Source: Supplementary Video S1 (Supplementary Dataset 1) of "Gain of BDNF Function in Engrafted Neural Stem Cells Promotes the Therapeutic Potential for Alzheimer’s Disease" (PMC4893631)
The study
The authors transplant GFP-expressing neural stem cells, cultured from newborn mouse hippocampus, into the hippocampus of 16-month-old Tg2576 mice, a transgenic model of Alzheimer's disease. The cells carry either a BDNF overexpression construct or an empty control vector.

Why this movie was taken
To look at grafted cells inside the living, anaesthetised mouse 4 weeks after transplantation. A flexible fibre probe of a confocal fluorescence endoscope (CellVizio 488) is lowered slowly into the hippocampus along the earlier injection path, at a stated constant speed of 0.1 µm/s. The view therefore changes with depth as the probe advances; it is not a time-lapse of one fixed field. Green is GFP, which marks grafted cells; host tissue is unlabelled. The caption does not say whether the file shows control cells, BDNF cells or both in turn. Frame interval and scale are not given.

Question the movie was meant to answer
Are GFP-labelled cells detectable along the probe path, and if so how many, how bright and how distributed?

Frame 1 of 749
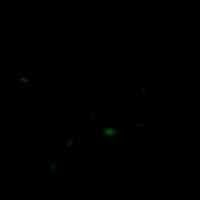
The system is a graft in an ageing, diseased brain: neural stem cells from newborn mouse hippocampus, placed four weeks earlier in the hippocampus of a 16-month-old Tg2576 mouse. These mice overproduce mutant human APP and, from other work, carry amyloid plaques and reactive glia by this age, a hard setting for new cells. Grafted cells must survive injection, find trophic support and then stay put, migrate or differentiate into neurons or glia. BDNF, acting through TrkB receptors, generally favours neuronal survival, neurite growth and synapse formation, so cells that secrete it might help themselves and their neighbours. GFP in the cytoplasm reports grafted cells that persist and still express the transgene; it reveals neither cell fate nor whether they carry BDNF or the empty vector.

As the probe descends the old injection track, it will sample successive depths for such cells. At the start it meets almost no GFP: about four faint, separate spots in otherwise dark tissue, visible mainly after brightening. They may be sparse grafted cells or cells just beyond the focal plane, but lipofuscin autofluorescence in aged tissue is also possible, and compression hides any processes. The probe has probably not reached the main graft, so this darkness says little about survival.

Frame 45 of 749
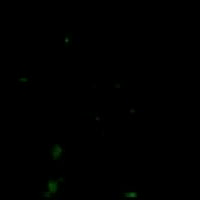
The grafted cells have probably not moved themselves; the advancing probe is bringing a slightly richer patch of tissue into focus. One GFP spot drifts across the field, dims and is lost, while two larger bodies strengthen lower on one side, the lower with a small lateral extension, and another appears at the nearby edge. Cells sliding through a thin optical section would come and go like this. Migration would not readily explain such coordinated turnover, although without a frame interval speed cannot exclude it.

The larger bodies are plausible grafted cell somata that still express GFP after four weeks, and the extension could be a short process or an overlapping neighbour. The tiny flickering points are too inconstant to count as cells. Signal remains very weak, so this is at most a sparse outlying population.

One correction: the spot at the side edge stays put while others shift, so it may belong to the probe tip, and my initial count of four possible cells was probably too high.

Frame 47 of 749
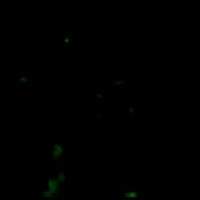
The grafted cells did not visibly change over these two frames. The two larger GFP-positive bodies keep their positions and approximate outlines, which supports real labelled structures, probably somata, over detector noise. The flattened body at the near edge is also unchanged, but it has stayed in exactly the same place since it appeared while tissue beside it drifted, so it may belong to the probe or image border. With so short a gap, the probe has probably moved too little to bring a new layer of tissue into focus, so this stillness says nothing about whether the cells can migrate.

The small extension beside the lowest body is now broader, rounder and partly set apart from it. That makes a second cell or cell fragment coming into focus somewhat more likely than a neurite, but the difference is close to flicker and compression, and two frames are far too few to show growth. I was also too sweeping about the tiny points: at least two hold their place here while others shift or fade, so those two could be small cell profiles, lipofuscin or fixed spots on the probe.

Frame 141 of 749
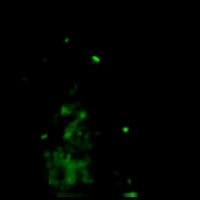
The probe is probably leaving sparse outlying cells and reaching a denser group of surviving grafted cells. The two earlier GFP-positive bodies change little at first. Then more than ten profiles come into view within the second half of the interval, forming a crowded patch with a looser chain of rounded bodies extending from it. Proliferation or new GFP expression would not readily fill tissue this abruptly. One separate cell beside the patch moves steadily from the near edge toward mid-field as the patch extends the same way, which fits tissue sliding past the tip better than migration.

Many donor cells therefore seem to persist after four weeks, perhaps retained along the injection track. The patch's diffuse, joined signal could be packed somata, overlapping processes or out-of-focus fluorescence, so cell number and fate remain unclear.

The flattened body at the near edge and the small upper point stay fixed while their neighbours move, so both probably belong to the probe or image border.

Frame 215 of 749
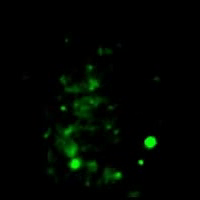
The graft now seems to hold a few very strongly GFP-positive bodies among many dimmer cells, and the probe is carrying both through view. The crowded patch glides away from the near edge and loosens into clusters and single profiles. Beside and behind it an isolated intense body enters, lobed at first and then smoothly round, followed almost at once by a second beneath the patch. These bodies and the lone cell beside the patch all travel broadly the same way but not at one speed: the isolated body covers about half as much ground again as the one beneath the patch, although the latter lies nearer the edge. Such shared but uneven drift fits tissue sliding and deforming against the tip better than cells crawling.

The intense bodies could be strongly expressing somata, tight clumps of grafted cells, or phagocytes loaded with GFP debris. Better focus probably contributes, and display saturation may hide internal structure. Roundness therefore does not show that they remain undifferentiated.

One correction: the small profile flanking the patch stays fixed throughout, so it should not be counted as a grafted cell.

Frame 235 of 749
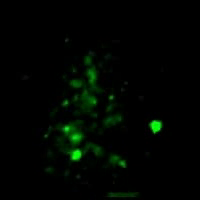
The graft still shows as a few intensely GFP-positive bodies among dimmer, clustered cells, while the tissue around the tip keeps deforming. The two intense bodies and most of the patch move the same way, but the isolated intense body travels nearly twice as far as the one beneath the patch. A small bright profile near the isolated body stays put at first, then shifts abruptly with the tissue and fades. Uneven drag, with brief sticking and release against the probe, could explain this better than cell migration, and the fading probably reflects loss of focus rather than cell death.

Beneath the patch, diffuse signal sharpens into separate rounded bodies, so part of the haze was probably cells outside the focal plane. The isolated body turns from smooth to angular with a short point, perhaps a process base or an adjoining cell, but not evidence of outgrowth.

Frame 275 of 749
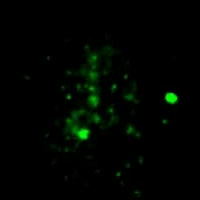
The graft is still being carried past the tip as a mixed population, and its crowded patch now resolves into more separate members. A hazy column becomes a chain of rounded profiles, probably somata coming into focus, although small ones could be process cross-sections or debris. Sparse small profiles also enter behind the patch, so labelled material extends beyond its dense part.

Both intense bodies move the same way and speed up together in the last third. A small companion beside the isolated body appears early and then keeps close to it, despite two dimmings, while the gap between them shrinks slightly. Such nearly shared motion fits tissue being dragged by the probe, not cells crawling. The upper end of the patch moves less than the intense body beneath it, so the tissue is probably being slightly compressed between them.

One correction: the point on the isolated body disappears early and the body becomes smoothly rounded, making a process base unlikely.

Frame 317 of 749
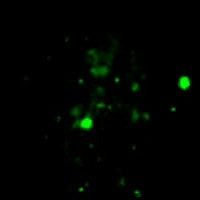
The grafted tissue is still sliding past the probe but is now deforming unevenly. The lowest cells of the patch's chain rise toward its almost stationary top until the chain shortens and its members blend together, so the tissue is probably being squeezed lengthwise, with focus loss hiding some members. Meanwhile the two intense bodies drift apart, the isolated one again moving almost twice as far. Both nearly halt together late in the interval and then resume. The signal keeps fluctuating through the halt, so it is a real pause of the tissue and not a repeated recording frame, which suits sticking and release or an uneven advance.

The curved haze around the lower intense body fades, leaving a separate rounded profile beside it, probably a neighbouring soma. A few small profiles still enter behind the patch, so labelled material continues there, sparsely.

The isolated body's companion is not rigidly tied to it. It closes in at first, then stops, and stays behind when the body moves on, almost vanishing and returning meanwhile. It may be a small structure catching on the probe and crossing the focal plane, not a dying cell.

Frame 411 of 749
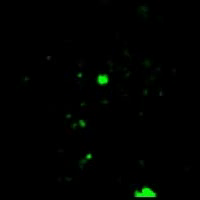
The probe is probably passing out of the dense part of the graft, whose labelled cells do not form an even layer. The crowded patch moves away and dims to a faint haze, its neighbours thin out, and the isolated intense body slides out at the side edge. These cells are being carried out of view or focus, so their loss is not evidence of death.

Until that exit, both intense bodies move almost equally far and the patch's top goes the same way, somewhat farther, so the earlier uneven drag has partly eased. Behind them, a hazy elongated profile sharpens and then separates into two small bodies, probably adjacent cells coming into focus rather than dividing.

At the end another very bright, large body enters, still cut off by the image border. Its lobed outline is partly due to overlap with the fixed edge spot, so it need not be a cluster; it could be a large soma, a tight clump or a debris-filled phagocyte.

The isolated body's companion creeps a little, in steps, then stops altogether as that body leaves. It has probably lodged against the probe, as a small cell or fragment could.

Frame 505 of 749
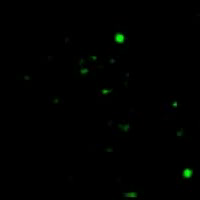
The probe has probably left the crowded part of the graft and entered looser tissue, where strongly GFP-positive bodies lie singly among dim, scattered profiles, some of them stationary and probably on the tip. The patch's last haze is lost early. The incoming bright body clears the border as one large rounded form, possibly a large soma or tight clump, crosses to the side edge and leaves. It travels more than twice as far as the remaining intense body, and obliquely, while the chain on the other side rises almost straight. That suggests tissue is being sheared and spread around the tip, not cells crawling. The chain speeds up at the end.

A smaller bright body follows the large one, slows and then stops near the side edge, where it holds its place while its neighbours keep drifting. It can be followed without a break, so it is the same body, probably a cell or clump of debris caught against the probe. The remaining intense body briefly gains a lobe, then rounds again, better explained by passing overlap than division or outgrowth.

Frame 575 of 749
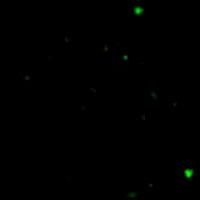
The probe is probably moving into tissue with very few grafted cells, since most of the dim GFP-positive profiles fade or leave and almost nothing replaces them. The remaining large bright body, the small body from the chain below it and a hazier profile drift obliquely the same way. The two bodies almost stop for about a third of the interval, then move steadily faster until its end. Such a shared halt and acceleration fits tissue sticking against the tip and then slipping, or an uneven advance, and not independent migration. Fading along the way more likely reflects loss of focus than cell death.

The small chain body briefly shows a pointed side and then a tail on the opposite side, then becomes compact. Passing neighbours or out-of-focus fragments explain this better than a growing neurite.

The bright body near the lower corner still barely moves while others pass, which supports a cell or debris lodged against the probe. Several dim spots are just as stationary and probably belong to the tip.

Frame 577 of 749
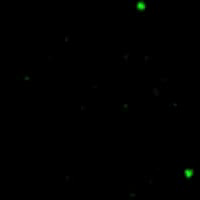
The tissue probably slipped against the probe, in depth as well as sideways, taking several of the last labelled cells out of focus. The large GFP-positive body and the hazier profile shift together by a similar step in the direction of their earlier drift. The large body's step is clearly longer than its preceding ones, continuing the acceleration already under way, so this may be part of a growing slip and not a separate jolt.

In the same step the small chain cell loses nearly all its signal and the hazier profile dims, too abruptly for cell death or GFP turnover. The large body stays bright, perhaps because it is thicker or deeper in the optical section, and loses a small side lobe, as a passing overlap would.

A faint residue remains almost where the chain cell lay, so that cell is probably still there but out of focus. A weak new point could be another cell, but is close to noise. The body near the lower corner stays fixed, supporting lodged material.

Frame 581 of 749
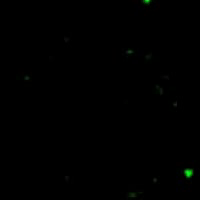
The tissue keeps slipping obliquely past the probe and seems to be changing depth as well, so the sparse labelled layer is partly exchanged. The large GFP-positive body moves on from one recorded image to the next without resting and is cut off by the image border. Below it, the faint residue of the small chain cell follows much the same course and then sharpens into a compact, elongated body, probably the same cell coming back into focus, while two dim mid-field profiles disappear in the same step. Such opposite, near-simultaneous changes fit a shifting optical section better than death or new GFP expression.

Toward the opposite border, a small rounded spot sharpens, perhaps another labelled profile. The flattened body at the very edge also brightens, but in the place where it has flickered since early in the recording, so it probably belongs to the probe or image border. The lower-corner body again stays put.

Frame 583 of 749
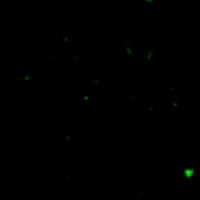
The tissue is still sliding past the probe, and the dim GFP-positive population changes from one image to the next. Several profiles beside the fixed side spot and near the far border vanish, while a compact body and a few fainter profiles appear mid-field, where little was visible before. Such exchange is too abrupt for death, new expression or crawling, and no clear path links the new body to a lost one. A slight change of optical section probably explains part of it, but weak points seen in a single image are also close to detector noise, so this alone does not show a new layer of labelled tissue.

The large body slips further behind the border. The elongated profile below it dims and tilts without clearly advancing, while its neighbour sharpens into a longer shape. These are plausibly cells cut at a new level, not neurites changing shape. The lower-corner body hardly moves, and several dim spots again stay put, consistent with attachment to the probe. The flattened body at the far edge nearly disappears without moving, so this is flicker in place and not tissue passing.

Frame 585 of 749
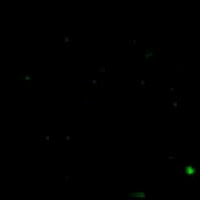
The tissue has slipped on past the probe, carrying away the last of the large GFP-positive body, which disappears beyond the border it was already crossing. The lower-corner body, held in place for so long, now shifts by roughly a quarter to a third of its width, broadly along the drift, and rounds up. A cell or clump of debris caught against the tip is probably starting to pull free, so it is not part of the probe.

The compact mid-field body is lost, and the elongated profile nearest the departed body fades to at most a faint trace, while a few weak profiles appear elsewhere. No paths link them, so a change of optical section, together with noise, explains this better than death or migration. The elongated profile's neighbour stays almost in place and bends slightly, perhaps as overlapping material passes; several dim spots remain fixed.

At the opposite border the fixed flattened spot brightens again and is briefly broader on one side. Passing tissue could add to it, but the signal is weak and does not enter the field, so it is no evidence of more graft.

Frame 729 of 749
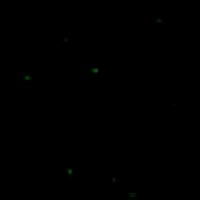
The probe has probably reached the sparse margin of the graft, or gone beyond it, since for much of this interval almost no labelled tissue passes. The lower-corner body pulls free early: it moves ever faster along the drift and leaves across the side border. A cell or debris caught against the tip was therefore carried off, not dying.

Nearly all the remaining points then hold their positions for a long stretch, several exactly where fixed spots lay before, so most are probably attached to the tip. The border profile likewise only brightens and fades in place. Either the tissue here is almost unlabelled or the advance has paused.

Later, three of the steady points disappear or nearly so. A compact GFP-positive body appears in mid-field and travels steadily along the earlier drift course, and another enters from the lower border and moves the same way, past a dim fixed spot. This shared movement marks both as tissue sliding by, so a few labelled profiles persist here. Small, processless profiles could still be lipofuscin, which accumulates in glia of ageing mouse brain (PMC10067636), so cell number stays uncertain.

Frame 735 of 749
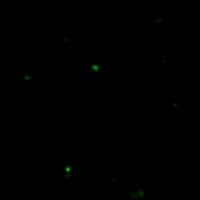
The probe is probably bringing a few more grafted cells into its optical section, so labelled tissue has not run out at this depth. The mid-field GFP-positive body broadens and rounds up as it shifts slightly toward the upper border. The lower body makes a similar small move early, then stalls, while a faint profile beneath it strengthens and closes up on it. These are plausibly two neighbouring cells being pressed together by uneven tissue drag, and their late pairing is not evidence of division.

At the lower border, a second body comes in beside the fixed spot and brightens, and two faint points appear elsewhere. Several small spots barely move, so they may belong to the tip. Motion marks the other bodies as tissue, but does not separate GFP from lipofuscin. The brightening is too quick for new GFP synthesis and suits better focus.

The body entering at the lower border is distinct from the fixed spot there, so it leaves open the possibility of more graft along the track.

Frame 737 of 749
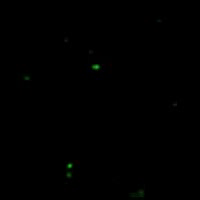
The tissue probably made another small slip past the probe, keeping this sparse labelled layer in view while slightly changing its focal level. The lower GFP-positive body resumes its earlier drift toward the upper border in a single frame step. Its partner follows by much less, but brightens from a flattened smear into a rounded profile, so a dark gap opens between them. These are plausibly two separate cells dragged unevenly, not a dividing pair. The mid-field body barely shifts but widens sideways, perhaps because more of it, or an overlapping neighbour, comes into focus; growth would be far slower.

Two faint points seen before are lost or nearly so, while several other spots stay put, as expected if those belong to the tip. The body at the lower border hardly advances, so it adds little evidence of more graft along the track.

One correction: the widening gap weakens my suggestion that the lower pair was being pressed together; the apparent closeness may have reflected poor focus on the partner.

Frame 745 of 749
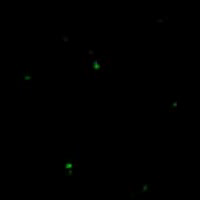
The tissue probably slipped slightly past the probe again, recutting the same sparse cells at a new level without bringing in a clearly new group. The body at the lower border moves inward early, clear of the adjoining smear, then nearly stops, so the slip is brief and local: the mid-field and lower bodies hardly travel.

The mid-field GFP-positive body first loses its sideways extension, then gains a faint cap toward the upper border. A passing neighbour or out-of-focus material explains this better than a neurite growing and retracting. In the lower pair, the upper body later broadens while its partner dims and reappears closer to it. Focus change with uneven drag is likelier than fusion or death, although the dim profile could be a different cell or fragment.

The fixed spot at the lower border nearly vanishes again, as it has done repeatedly, so its fading says nothing about the graft. Its neighbour, by contrast, has moved into the field, which modestly supports a little more labelled tissue along the track.

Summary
Neural stem cells grafted into an ageing, amyloid-producing hippocampus must survive and integrate there, and GFP marks those that still express the transgene at four weeks. The probe samples them along the old injection track, so changes over the movie mostly reflect place and focus, not cell behaviour.

Frames 1–47 show only a few weak profiles. By frame 141 a crowded patch appears, and by frames 215–235 two intense rounded bodies lie among many dimmer, clustered ones. The patch resolves partly into separate bodies (frame 275), deforms (frame 317) and is fading by frame 411. By frame 505 bright bodies lie singly among sparse profiles. After a halt, drift speeds up until the last large body leaves (frames 541–585). Almost no labelled tissue passes in frames 601–659, and a few small bodies drift in late (frames 709–745).

Shared, uneven drift suggests that tissue is dragged and sheared around the tip. It halts and restarts (around frames 301–313 and 513–537), and one bright body lodges near the edge from about frame 489, then pulls free at frames 585–593. Repeated images recur only about every 25 frames, as frame-rate conversion would give, and do not explain these halts. No division, death, neurite growth or active migration is demonstrated.

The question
The movie answers partly. GFP-positive structures are detectable, most clearly in frames 141–317. They are unevenly distributed: few at the start, a patch with some 25–50 bright peaks depending on threshold and frame (141–295; peaks, not cells), about a dozen at frame 505 and a handful at frame 745. Brightness ranges from barely detectable to saturated; only about four bodies are very intense.

A reliable count is not possible: cells overlap, leave focus and may re-enter. At least five spots stay fixed with the probe, including one at the lower border that flickers throughout, and lipofuscin could contribute. In the paper's other movie, labelled as a BDNF cell graft at 28 days, small bright granules lie outside the grafted cell and within outlined endogenous cells, so a point is not necessarily a graft cell. Without scale or frame interval, density and depth remain unknown. The file does not identify its treatment, so it cannot show whether BDNF increases survival. Cell fate is also unresolved.

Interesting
1. Intense rounded bodies stand apart from dim neighbours (frames 215–235, 505). They could be high-expressing cells, tight clumps or phagocytes holding GFP debris. The grafted cell in the other movie is elongated, so roundness here may reflect resolution, saturation or a different kind of body. The contrast is clear, its cause unknown. Sections stained for GFP, Iba1/CD68, DCX, NeuN and GFAP could separate these.

2. Labelled cells form a dense patch with sparse surroundings. This could mean local retention with limited dispersal, or patchy survival; confidence is moderate, because the path through tissue is uncertain. Cleared brains with a dye-marked track, examined at several times in both treatment groups and with plaques stained, would test this.

3. Tissue moves obliquely, with halts and accelerations, although the probe was said to advance steadily, and labelled bodies lodge against the tip. The isolated body's small companion stalls (frame 299) and settles at a point (by frame 355) where a spot is still seen at frame 745. Stop-and-go motion is secure; friction is likely, but breathing, pulse or an uneven advance are not excluded. Lodged bodies and drag could distort counts and briefly deform the graft. Fiducial beads, original timestamps and synchronised respiration and heartbeat recordings could identify the cause; histology afterwards could check for probe damage.

